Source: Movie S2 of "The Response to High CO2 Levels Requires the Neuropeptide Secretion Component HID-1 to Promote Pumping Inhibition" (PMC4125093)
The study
The authors expose Caenorhabditis elegans to gas mixtures with raised CO2, count contractions of the pharynx muscle ("pumping"), and test which genes and neurons affect the pumping rate.

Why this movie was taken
It shows one animal of the mutant strain hid-1(yg316), which has a premature stop codon in hid-1, a gene involved in neuropeptide secretion. Movie S1 shows a wild-type animal under the same two gases. The view is through a dissecting microscope, with no fluorescent marker. Left: the worm, with a yellow box around one end. Upper right, yellow frame: enlarged view, apparently of the boxed area. Lower right: text naming the gas, "normal air" (white) first, then "10% CO2" (red). The pharynx is not labelled. The box is not in the same place in the first and last frames. The VideoMach text is a software watermark. In the paper's assays, 1-day-old adults were on agar plates with bacteria, at 22°C. No clock, frame interval or scale is given.

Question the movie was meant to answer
What does the pharynx of this hid-1 mutant do in normal air and in 10% CO2?

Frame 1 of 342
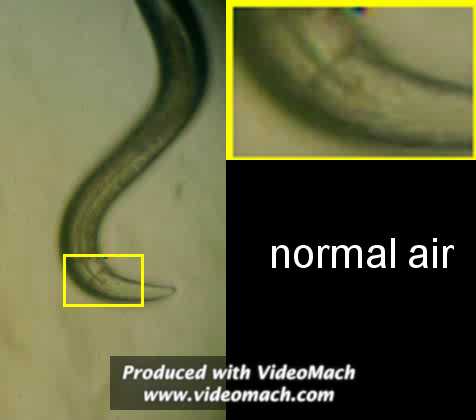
The pharynx, the worm's feeding pump, is a muscular tube of corpus, narrow isthmus and terminal bulb. In each pump, the corpus and terminal bulb contract together, opening the lumen to draw in bacteria and turning the grinder plates in the bulb; relaxation then expels liquid and traps food. From other work, the muscle can beat on its own, but cholinergic MC neurons drive fast pumping, glutamatergic M3 neurons shorten each contraction, and serotonin speeds feeding to roughly four beats per second on food. CO2 is sensed partly by BAG neurons, whose signals could reach the pharynx through neuropeptides. HID-1 supports the dense-core vesicles that carry those peptides, and worms lacking it show impaired neurosecretion (PMC10522040), so its early stop codon probably weakens this signalling. The experiment therefore asks whether 10% CO2 changes the pumping of this mutant, and so whether the response needs HID-1.

The animal is now in normal air, its body in a smooth bend. The boxed tapering end is probably the head: its tissue is clearer than the darker, probably gut-filled midbody. Inside it, a dark transverse line fits the boundary between pharynx and intestine, crossed by a thin line that is probably the gut lumen; a small dark mark just mouthward is probably the grinder of the terminal bulb. One still cannot show whether the muscle is pumping; that requires repeated movement of this mark.

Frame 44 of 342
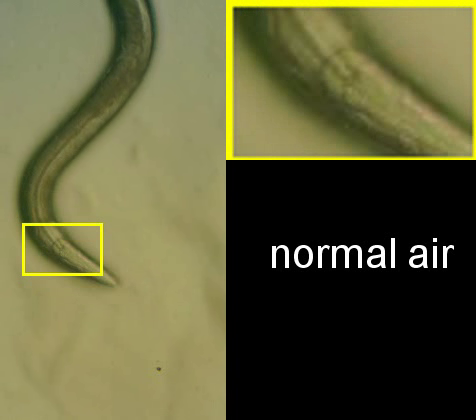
The mutant first crawls forward over the agar; the movie then cuts to a differently lit view, where it backs along its own track, its head swinging and briefly hooking at the tip before straightening. In the reversal, the pale structures inside the midbody slide tailward while the bend stays in place, so the trunk muscles are propagating a wave. From other work, the AVB and AVA interneurons, through B-type and A-type motor neurons, bias this wave forward or backward, while head motor neurons such as SMD and RMD bend the head. Locomotion runs mainly on fast synaptic transmission, so this mutant's nerve–muscle system clearly still works.

The leading, probing motion supports this end being the head. The transverse line keeps its place between the granular bulb and a pale stretch, probably the clear front of the intestine, as the pharynx–intestine boundary should. Just mouthward, the presumed grinder turns from a spot into a ring, a paired mark or a fork, sometimes in a single step, while the boundary keeps its form. Bulb muscle turning the plates would do this, so the pharynx is probably pumping in air. The head is moving through most of these changes, however, and the steady stretches are too short to give a rate.

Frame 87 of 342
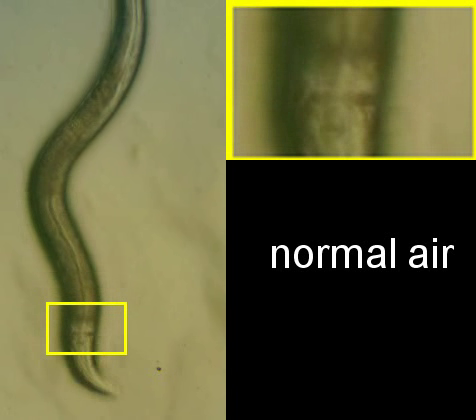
The mutant ends its reversal and crawls forward again, so its motor circuit has switched from backward to forward drive. The animal first retreats a little further, with its head hooking at the turning point, then advances steadily past where it started. As it goes, the head swings to one side and back, and a new bend forms in the neck while the trunk follows nearly the same curved path. In other work, B-type motor neurons sense the bend of the segment ahead and pass it tailward, which probably explains this following. An animal on agar lies on its side, so these swings are probably dorsoventral.

The internal anatomy is now clearer: a thin central line, probably the intestinal lumen, runs through the darker tissue to the transverse line, strengthening its reading as the pharynx–intestine boundary. A small dark spot just mouthward again fits the grinder. Whether it is beating still cannot be judged, because crawling moves the whole bulb and says nothing by itself about feeding.

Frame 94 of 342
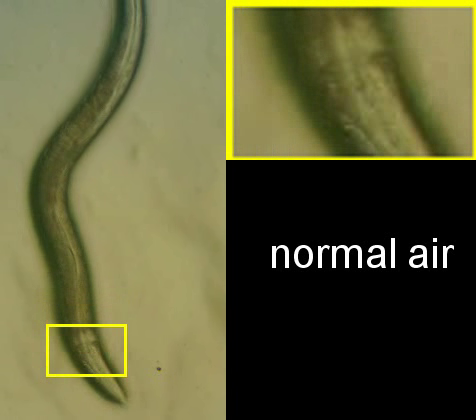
The mutant keeps probing with its head while advancing only slightly, so its head motor circuit is changing bends faster than the trunk carries the body forward. The hooked head first opens out, curves again toward the same side, then extends nearly straight as the neck shifts the opposite way. The trunk's main bends barely change. Contraction of head muscle on one side with relaxation on the other probably produces each swing.

For most of this stretch only the rear of the terminal bulb is in the enlarged view, with the pharynx–intestine boundary clear above it. The presumed grinder seems to change outline at the last step, but the boxed area is moved mouthward at that moment and the neck bends too, so the change cannot be assigned to the plates. In a pump, terminal-bulb contraction would pull them backward; no such repeated cycle can be followed. These views therefore show neither steady pumping nor its absence, still in normal air.

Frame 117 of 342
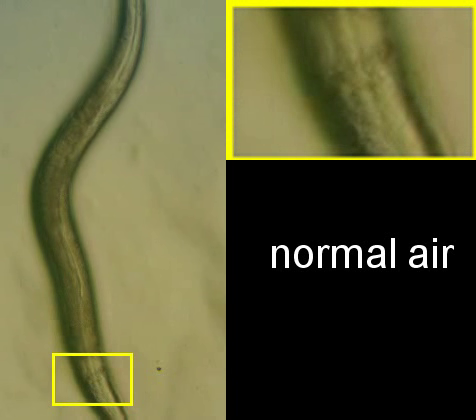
The mutant completes one full head swing while creeping forward, so its head motor circuit is alternating between the two sides' muscles. The head bends from one side to a sharp curve on the other, then returns to nearly its starting direction, while the trunk's main bends hold. The pharynx–intestine boundary ends less than a body width further along, and the mouth has left the view. In other work, GABAergic RME neurons limit each head bend by relaxing the stretched-out contraction; that swings reverse here fits such control but does not test it.

The pharynx is carried along by the neck: it lies in its own basement membrane, with its own neurons joined to the rest of the nervous system mainly through the RIP pair. Its own activity shows too. In the later, steadier part of the swing, the presumed grinder shifts and changes from spot to fork to bar between successive views, while the boundary and the intestine just behind it keep their form. A tilt of the whole neck should alter all of these together, so bulb muscle is probably turning the plates: the pharynx is pumping in air. The steady stretch is too short and too coarsely sampled to count beats.

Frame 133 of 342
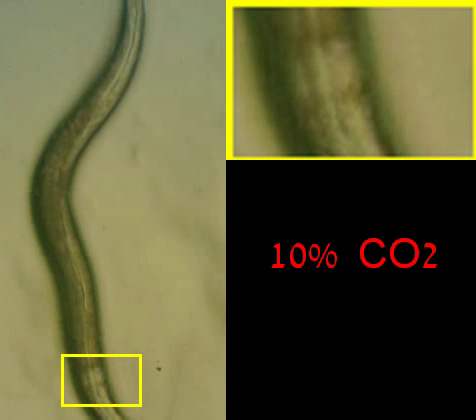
The mutant meets the labelled 10% CO2 without an immediate reversal: it creeps forward and holds its trunk bends, while the neck straightens slightly. Its posture carries across the gas change and a brief darkening of the view, which is probably a transition or lighting effect, so this looks like the start of exposure. In other work, BAG neurons detect CO2 through the receptor guanylate cyclase GCY-9, whose cGMP opens TAX-2/TAX-4 channels. That sensing takes seconds, but gas must first reach the animal, and the label does not show when it did.

Any effect on feeding would then need a route into the largely isolated pharynx; peptides released into the body fluid are one candidate, probably reduced here by loss of HID-1. Beside the pharynx–intestine boundary, the bulb's dark marks shift and change contrast, but the neck moves too. No repeated grinder stroke can be followed, so neither continued pumping nor a stop is yet shown.

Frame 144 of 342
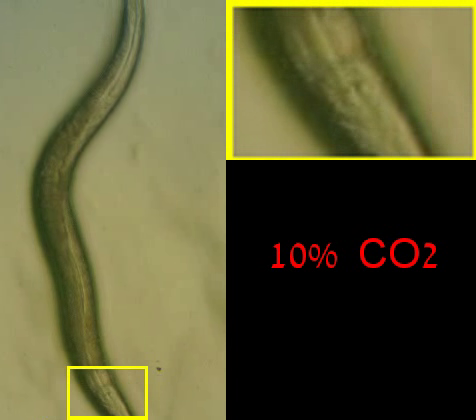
The mutant nearly stops crawling in 10% CO2 without reversing, which gives the steadiest view of its pharynx so far. The neck bends once to one side, then settles; the pharynx–intestine boundary and the trunk barely move. CO2 briefly slows wild-type worms in other work (PMC3115024), but this animal was already creeping in air, so the pause cannot be assigned to the gas.

With the boundary and the intestine behind it almost fixed, the presumed grinder keeps changing: a slanted dark line, a forked mark, then a more compact one, with a visible difference at most steps. A change confined to the middle of the bulb is what muscle moving the plates would produce, whereas rolling or refocusing should also alter the neighbouring tissue. The pharynx is therefore probably still pumping in CO2. Single beats are too fast to separate in these views, so there is no pumping rate.

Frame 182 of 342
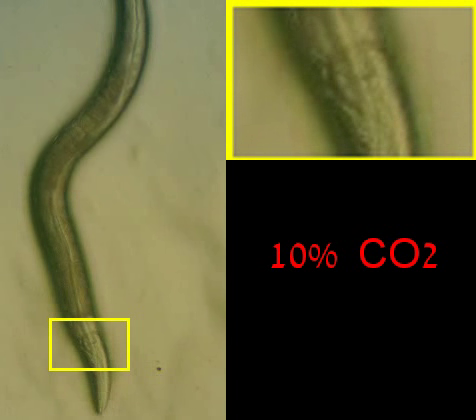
The mutant breaks its pause in 10% CO2 with a short reversal, so its motor circuit has switched to backward drive. It first stays almost still, then retreats by about one body width along its own track, with the trunk bends held in place; the pharynx–intestine boundary slides tailward and the mouth comes into view. The retreat then slows nearly to a stop, and the head tip swings from one side toward the other. In wild-type worms, a CO2 rise triggers reversals off food but suppresses them on food (PMC3115024). This animal also reversed in air, so the gas need not be the cause.

During the initial stillness, the presumed grinder goes from forked to compact to fainter and back to forked, some steps changing it sharply and others hardly at all, while the boundary and the tissue behind it keep their form. Intermittent or coarsely sampled plate movement would look like this, so pumping very probably continues. Retreat then carries the bulb partly out of the enlarged view, and its dark marks reappear altered only after the head has moved, so strokes there are hidden rather than absent.

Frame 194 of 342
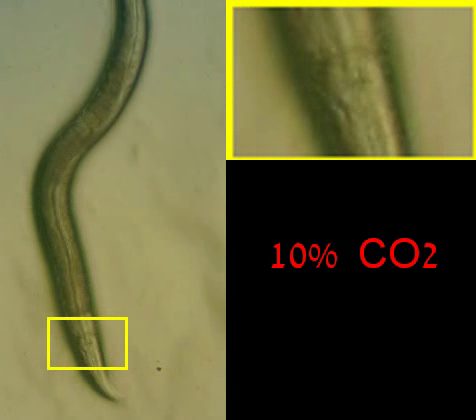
The mutant's head motor circuit now bends the snout sharply while its trunk stays nearly still in 10% CO2. The reversal has run out: the trunk bends hold and the pharynx–intestine boundary hardly moves, while the head tip curls steadily toward one side into a hook. Head muscle on the inside of the curve is probably contracting while the opposite side relaxes, so probing continues without propulsion.

The terminal bulb, just behind this bend, is again in view. Its presumed grinder goes from a forked mark to a transverse bar, then briefly to a rounded mark closer to the boundary, and back to a forked shape. This partial return to an earlier form fits plates pulled back and released by bulb muscle, making a complete stop of pumping in CO2 less likely. Rolling of the bending neck could still contribute, and one possible cycle gives neither a rate nor a comparison with air.

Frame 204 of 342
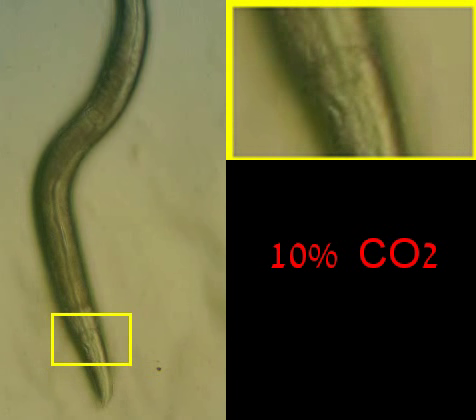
The mutant releases its head bend in 10% CO2 while the trunk wave stays stalled, so its head muscles are still being driven separately from the body. The hooked snout swings open quickly, then holds nearly straight. Muscle inside the former curve is probably relaxing as the opposite side takes over; motor neurons in the nerve ring control these muscles finely enough for such local movements. The pharynx–intestine boundary slips slightly tailward, a fraction of a body width, so the animal draws back a little without a full reversal.

The presumed grinder goes from a forked mark to a curved, then compact one as the snout unbends, and it goes on changing for a few views after the head has straightened, with the boundary beside it steady. Only then does it become fainter and nearly constant. Head movement therefore does not account for all of the change, and bulb muscle is probably still moving the plates. The quiet end could be a short rest or a chance of sampling, because one pump in other work lasts only a fraction of a second.

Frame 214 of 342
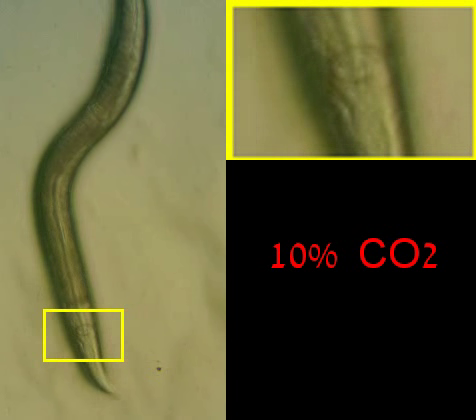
The mutant's head muscles start a new bend in 10% CO2 while its trunk wave stays stalled. The nearly straight snout curves gradually to one side and draws back slightly, so contraction on the inside of the curve probably drives another probing swing without locomotion.

The terminal bulb becomes easier to read as the pharynx–intestine boundary sharpens into a rounded arc, the bulb's rear edge, with the pale front of the intestine behind it. Mouthward of this arc, the grinder goes from faint to a compact dark spot, then forked, hooked and bar-like, and ends forked again. It also shifts toward the arc and away again between successive views, while the arc and a pale fold beside the bulb largely keep their form. Such a back-and-forth confined to the plates is what bulb muscle produces in pumping, and a slow one-way head bend does not explain it. The pharynx has therefore very probably not stopped. The views are too widely spaced for the strokes to give a rate to compare with air.

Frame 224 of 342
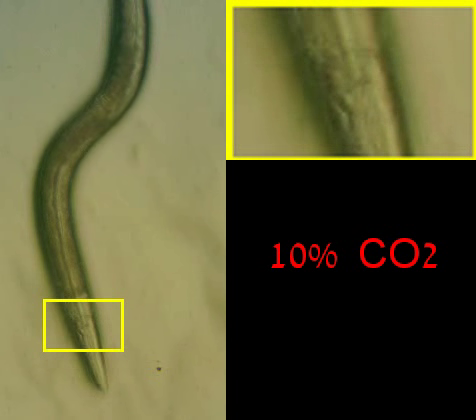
The mutant's head muscles release the latest bend in 10% CO2 while the trunk wave remains stalled. The hooked snout opens quickly and then stays nearly straight as the head draws back a small fraction of a body width, too little for a full reversal.

This quieter phase gives better evidence about feeding than the last unbending, when the grinder mark settled along with the head. Here the presumed grinder keeps changing after the snout has straightened: a compact spot becomes a narrower fork, then a transverse mark, while the pale fold beside it keeps its shape and the neck hardly moves. Terminal-bulb muscle rocking the plates would produce such a local change, so pumping probably continues under CO2. The final oblique mark is less informative, because the enlarged area has been repositioned to follow the retreat.

If so, reduced HID-1-dependent peptide signalling could be leaving the pharynx free to beat, but that needs the wild-type comparison. Strokes still cannot be counted, and slight rolling remains possible.

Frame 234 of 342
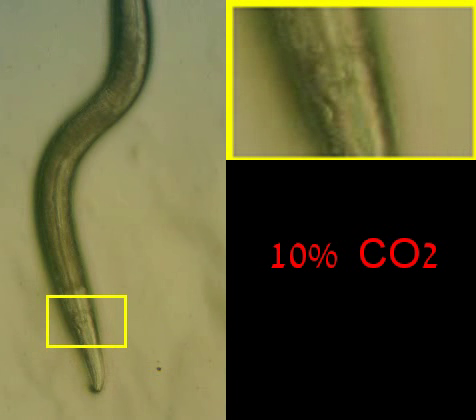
The mutant's head muscles curl the snout slowly to one side in 10% CO2, then swing it quickly across to the other, while the trunk bends hold and the animal makes no progress. In other work, the head's muscle rows are driven as separate sectors, so the nose can also tip out of the body's plane; the blunter snout and altered detail after the swing may reflect such a tilt or a change of focus.

The slow curl gives the more useful view of the terminal bulb. The presumed grinder alternates between forked and compact or bar-like forms, returning to a fork before the quick swing, while the pale fold beside it stays nearly constant. A slow bend in one direction explains this back-and-forth less easily than bulb muscle pulling and releasing the plates, so continued pumping under CO2 gains support. The marks are faint and strokes may be missed, so no rate follows. The change at the fast swing says little, because the whole neck shifts with it.

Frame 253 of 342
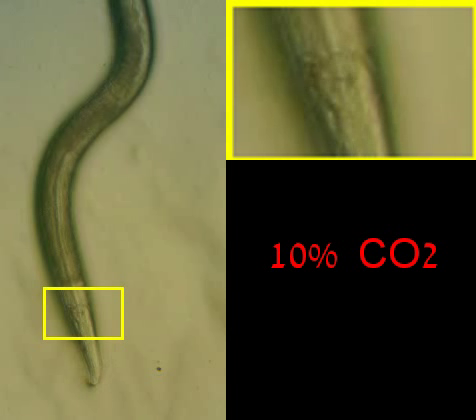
The mutant's head muscles complete another side-to-side swing in 10% CO2 while its trunk wave stays stalled. The slightly hooked snout straightens, bends gradually to the opposite side, then returns quickly to nearly straight. The animal also draws back about a fifth of a body width with its trunk bends unchanged, so backward drive is at most weak and brief.

Before the opposite bend, the presumed grinder changes from a forked mark to a wider, bar-like one, then fades and becomes compact. The pale fold beside it is still recognisable, so this again fits bulb muscle moving the plates, and pumping probably continues. During the bend, the mark becomes bracket-shaped, then a rounded outline that probably belongs to the bulb itself, and ends as a transverse mark. The fold shortens to a bright spot over the same period, so it is a less fixed reference than I assumed. Neck tilt could explain these later changes, and strokes still cannot be counted.

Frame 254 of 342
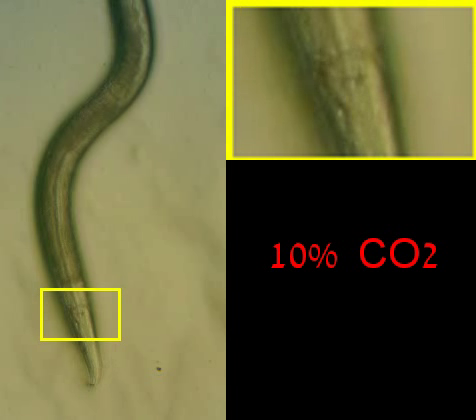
The mutant's head, neck and trunk muscles hold almost still in this step in 10% CO2. The snout keeps the slight bend it already had, and its dark, blunt end fades, probably as the tip tilts out of the focal plane. A small out-of-plane move of the nose would fit head muscle sectors that can be driven separately, but a focus change would look the same.

The terminal bulb shows no clear stroke in this single step. The presumed grinder keeps its transverse form and its spacing from the bright spot left by the pale fold. Both shift together in the enlarged view because the boxed area was repositioned, so this is not plate movement. A pumping pharynx also rests between contractions, so one such step neither weakens the case for continued pumping nor shows a pause.

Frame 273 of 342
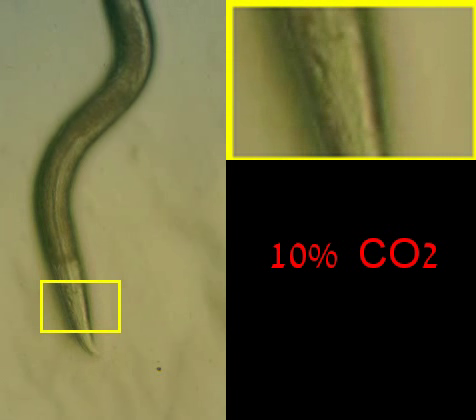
The mutant slips backward a little under half a body width in 10% CO2 while its head muscles keep alternating, so backward drive is weak but longer-lasting than in the last few small retreats. The pharynx–intestine boundary slides tailward, slowly and then in a quicker step, with the trunk bends almost unchanged. The snout swings from a slight curl on one side to the other, briefly back, then over again, probably as opposing head muscles take turns contracting.

Before the quicker step, the presumed grinder goes from a transverse mark to a compact spot and back to a transverse bar, while the head bends only one way. That return again fits bulb muscle moving the plates, so pumping probably continues, although the neighbouring bright fold also changes and leaves slight rolling possible. The retreat then carries the bulb to the edge of the enlarged view, where the mark becomes compact and fades. Its fading there is not evidence that pumping stopped.

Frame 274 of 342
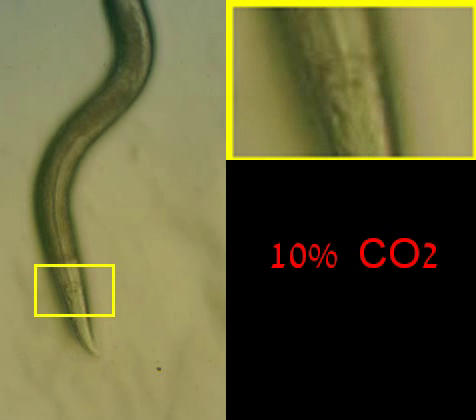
The terminal-bulb muscle probably moves the grinder in this step in 10% CO2, while the head and trunk muscles hold the body still. The trunk bends and snout curve are unchanged, so the backward slip has paused. The boxed area has been moved tailward to recover the bulb, and most of the shift in the enlarged view comes from that.

A slanted dark streak just mouthward keeps its place in the neck, as does the neck outline. Against this steady reference, the presumed grinder, which had faded into pale tissue, reappears as a transverse bar with a short mark on either side. A mark that returns without head movement fits plates shifting during a contraction or relaxation, and supports the earlier view that its fading did not mean a stop. Because it had been near the edge of the view, a slight change of focus could also explain it. One step is no full stroke and gives no rate.

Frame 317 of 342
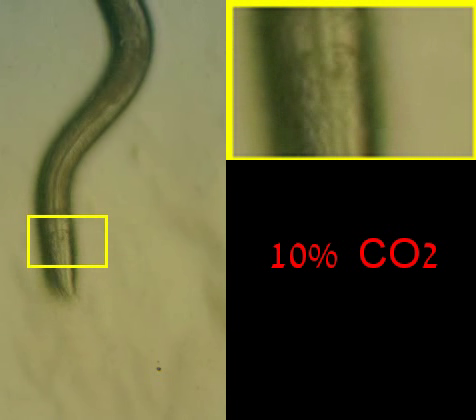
The mutant resumes backing in 10% CO2 after a phase of small head swings, so backward drive has strengthened from the earlier slips into a real retreat. The snout first shortens, extends and shifts to the other side with little travel. The animal then withdraws about one body width along its own track, mostly in the second half, and the neck straightens as it enters the path of the trunk. A-type motor neurons probably drive this, but backing also occurred in air, so CO2 need not be the cause.

Before the retreat, the terminal bulb is well placed. The presumed grinder fades, returns as a dark hooked mark just mouthward of the pharynx–intestine boundary, then breaks into stacked bars, differing at almost every step while the boundary and the intestine behind it change much less. Head swinging overlaps these changes, but it would not alter the plates alone, so pumping very probably continues. The bulb then leaves the enlarged view, and when recovered it shows a curved outline with a short hooked mark. That gap hides any strokes, so it cannot be read as a pause, and there is still no rate.

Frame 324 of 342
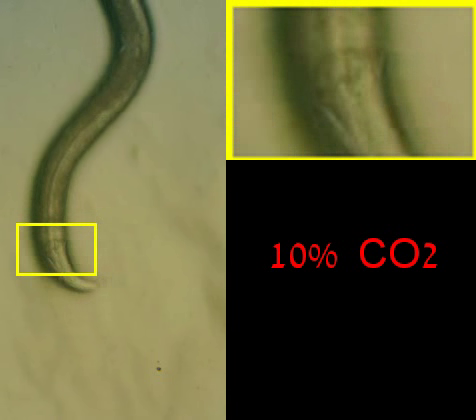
The mutant ends its retreat in 10% CO2 and bends its head again, so backward drive has given way to local head control. The nearly straight snout curls steadily to one side into a hook, probably as muscle inside the curve contracts. The neck bows slightly the opposite way and the pharynx–intestine boundary shifts a little mouthward late on, while the trunk bends hold.

The bulb is now among its clearest views. Just mouthward of the boundary, the presumed grinder goes from a short hook to a broad transverse bar, then a small mark with an upright, a compact dark bar, and finally a lengthwise line reaching back toward the boundary. A pale streak beside it persists through most of these changes, and the compact bar forms while the boundary barely moves. Bulb muscle turning the plates explains this better than a one-way head bend, so pumping probably continues. The final lengthwise form coincides with neck movement and may partly reflect roll; there is still no countable rate.

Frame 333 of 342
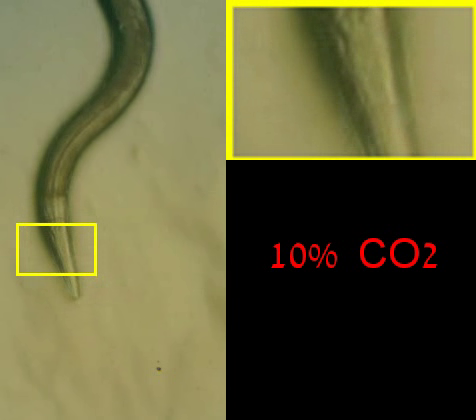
The mutant's head muscles release the hook in 10% CO2 as backward drive resumes weakly. The snout opens first with little travel, then the animal slips tailward by roughly half a body width and the neck straightens along the trunk's path. Muscle inside the former curve probably relaxes, with A-type motor neurons pulling the body back.

In the opening phase, the presumed grinder goes from a lengthwise line, through a broader paired mark, to a compact forked spot while the pharynx–intestine boundary behind it barely moves. That fits bulb muscle turning the plates, so continued pumping remains likely, though the unbending neck could contribute. The retreat then carries the bulb out of the enlarged view, hiding any later strokes.

A sharper dark-to-clear edge is now plain farther tailward. It is probably where the dark, filled intestine begins; the pale stretch between it and the bulb's rear edge is probably the clear front of the intestine.

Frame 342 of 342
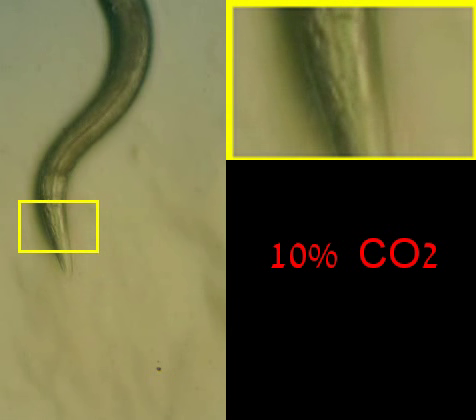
The mutant keeps backing in 10% CO2 until the movie ends, so the weak backward drive has persisted. The animal slips tailward by a little under half a body width, its trunk bends nearly fixed. The snout tip fades, probably because the head tilts out of focus. The sharp dark-to-clear edge travels back with the body, supporting its reading as the start of the dark intestine, with the pale intestinal front and the grinder-bearing bulb mouthward of it.

Early in the slip, the presumed grinder comes back into the enlarged view as a box-like mark, then becomes a smaller bar before the retreat carries it out. The whole neck is moving, so this is only weak support for a stroke.

Overall, the grinder kept changing form and position in CO2 while the boundary beside it and the neck were nearly still, so this mutant's pharynx very probably went on pumping. That would fit CO2 acting on feeding through HID-1-dependent peptides, provided that wild-type animals stop or slow. No pumping rate was measurable in either gas.

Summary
The pharynx is a largely self-contained muscular pump. Its terminal bulb turns grinder plates with each stroke, while nerves and circulating signals set the pace. From other work, HID-1 supports the dense-core vesicles that carry neuropeptides (PMC10522040), so this mutant probably sends weaker peptide signals to its feeding muscle, while its locomotor synapses still work.

In air (frames 1–118; no clock is shown, and the movie cuts after frame 14), the mutant crawled forward, reversed (by frame 44), advanced again (by frame 87) and swung its head while creeping. In short steady stretches, its grinder changed form while the tissue just behind the bulb did not. Under the 10% CO2 label (from frame 119), it crept on briefly and nearly stopped by frame 144. From about frame 160 it backed by one body width, then slipped back slowly and in small steps, and was still backing at frame 342. Its head kept swinging while the trunk bends mostly held. The grinder kept shifting and changing shape, including while the neck was almost still, so the bulb muscle very probably stayed active.

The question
The movie answers mostly for CO2. The mutant's pharynx very probably keeps pumping in 10% CO2. With the pharynx–intestine boundary held fixed, the grinder changes at most steps in frames 134–143, 284–299 and 318–323, and in frames 185–241 it shifts back and forth along the body. Its typical step there is at least three times that of the boundary or the fold beside the bulb. Rolling or refocusing would alter those neighbours too. In air, the same kind of change appears in short stretches (frames 97–103 and 108–113), so the pharynx was probably pumping there as well. No rate can be read in either gas: if this movie was taken like the wild-type one, whose clock shows about six frames per second, feeding at about four beats per second is too fast to count. A lasting stop in CO2 is very unlikely, but slowing cannot be excluded. In the wild-type movie, the grinder mark in 10% CO2 instead keeps nearly the same form and place through most of frames 161–195. That fits a pharynx that has largely stopped, though it is one animal. In other work, high CO2 inhibits pumping, and loss of unc-31, which blocks dense-core vesicle release, impairs this (PMC5760098). A need for HID-1 fits, but many animals and a rescue are needed to establish it.

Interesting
First, the mutant drifted backward in CO2: the front of its dark intestine retreated by roughly four body widths between frames 133 and 342. In other work, wild-type worms on food speed up and suppress reversals in lasting high CO2 (PMC3115024), so sustained backing may be unusual. I am confident of the retreat but not its cause, since the animal also reversed in air. Tracking many mutants and wild-type worms through air–CO2–air switches would test this.

Second, the head kept bending while the trunk slid back only about one body width (frames 194–273), so CO2 might suppress propulsion but spare head motor circuits. The uncoupling is clear; a link to CO2 is a guess. Calcium imaging of head and body-wall muscle under both gases would test it.

Third, the grinder kept moving while crawling stalled, so feeding does not depend on active crawling here. In other work, unc-54 mutants that rarely move pump normally, although silencing body-wall muscle inhibits pumping through neural and humoral signals (PMC5760098). My confidence is moderate that CO2 controls the two separately. High-speed imaging or electropharyngeograms, with locomotion tracked where possible, in mutant, wild-type and hid-1-rescued animals would test it.

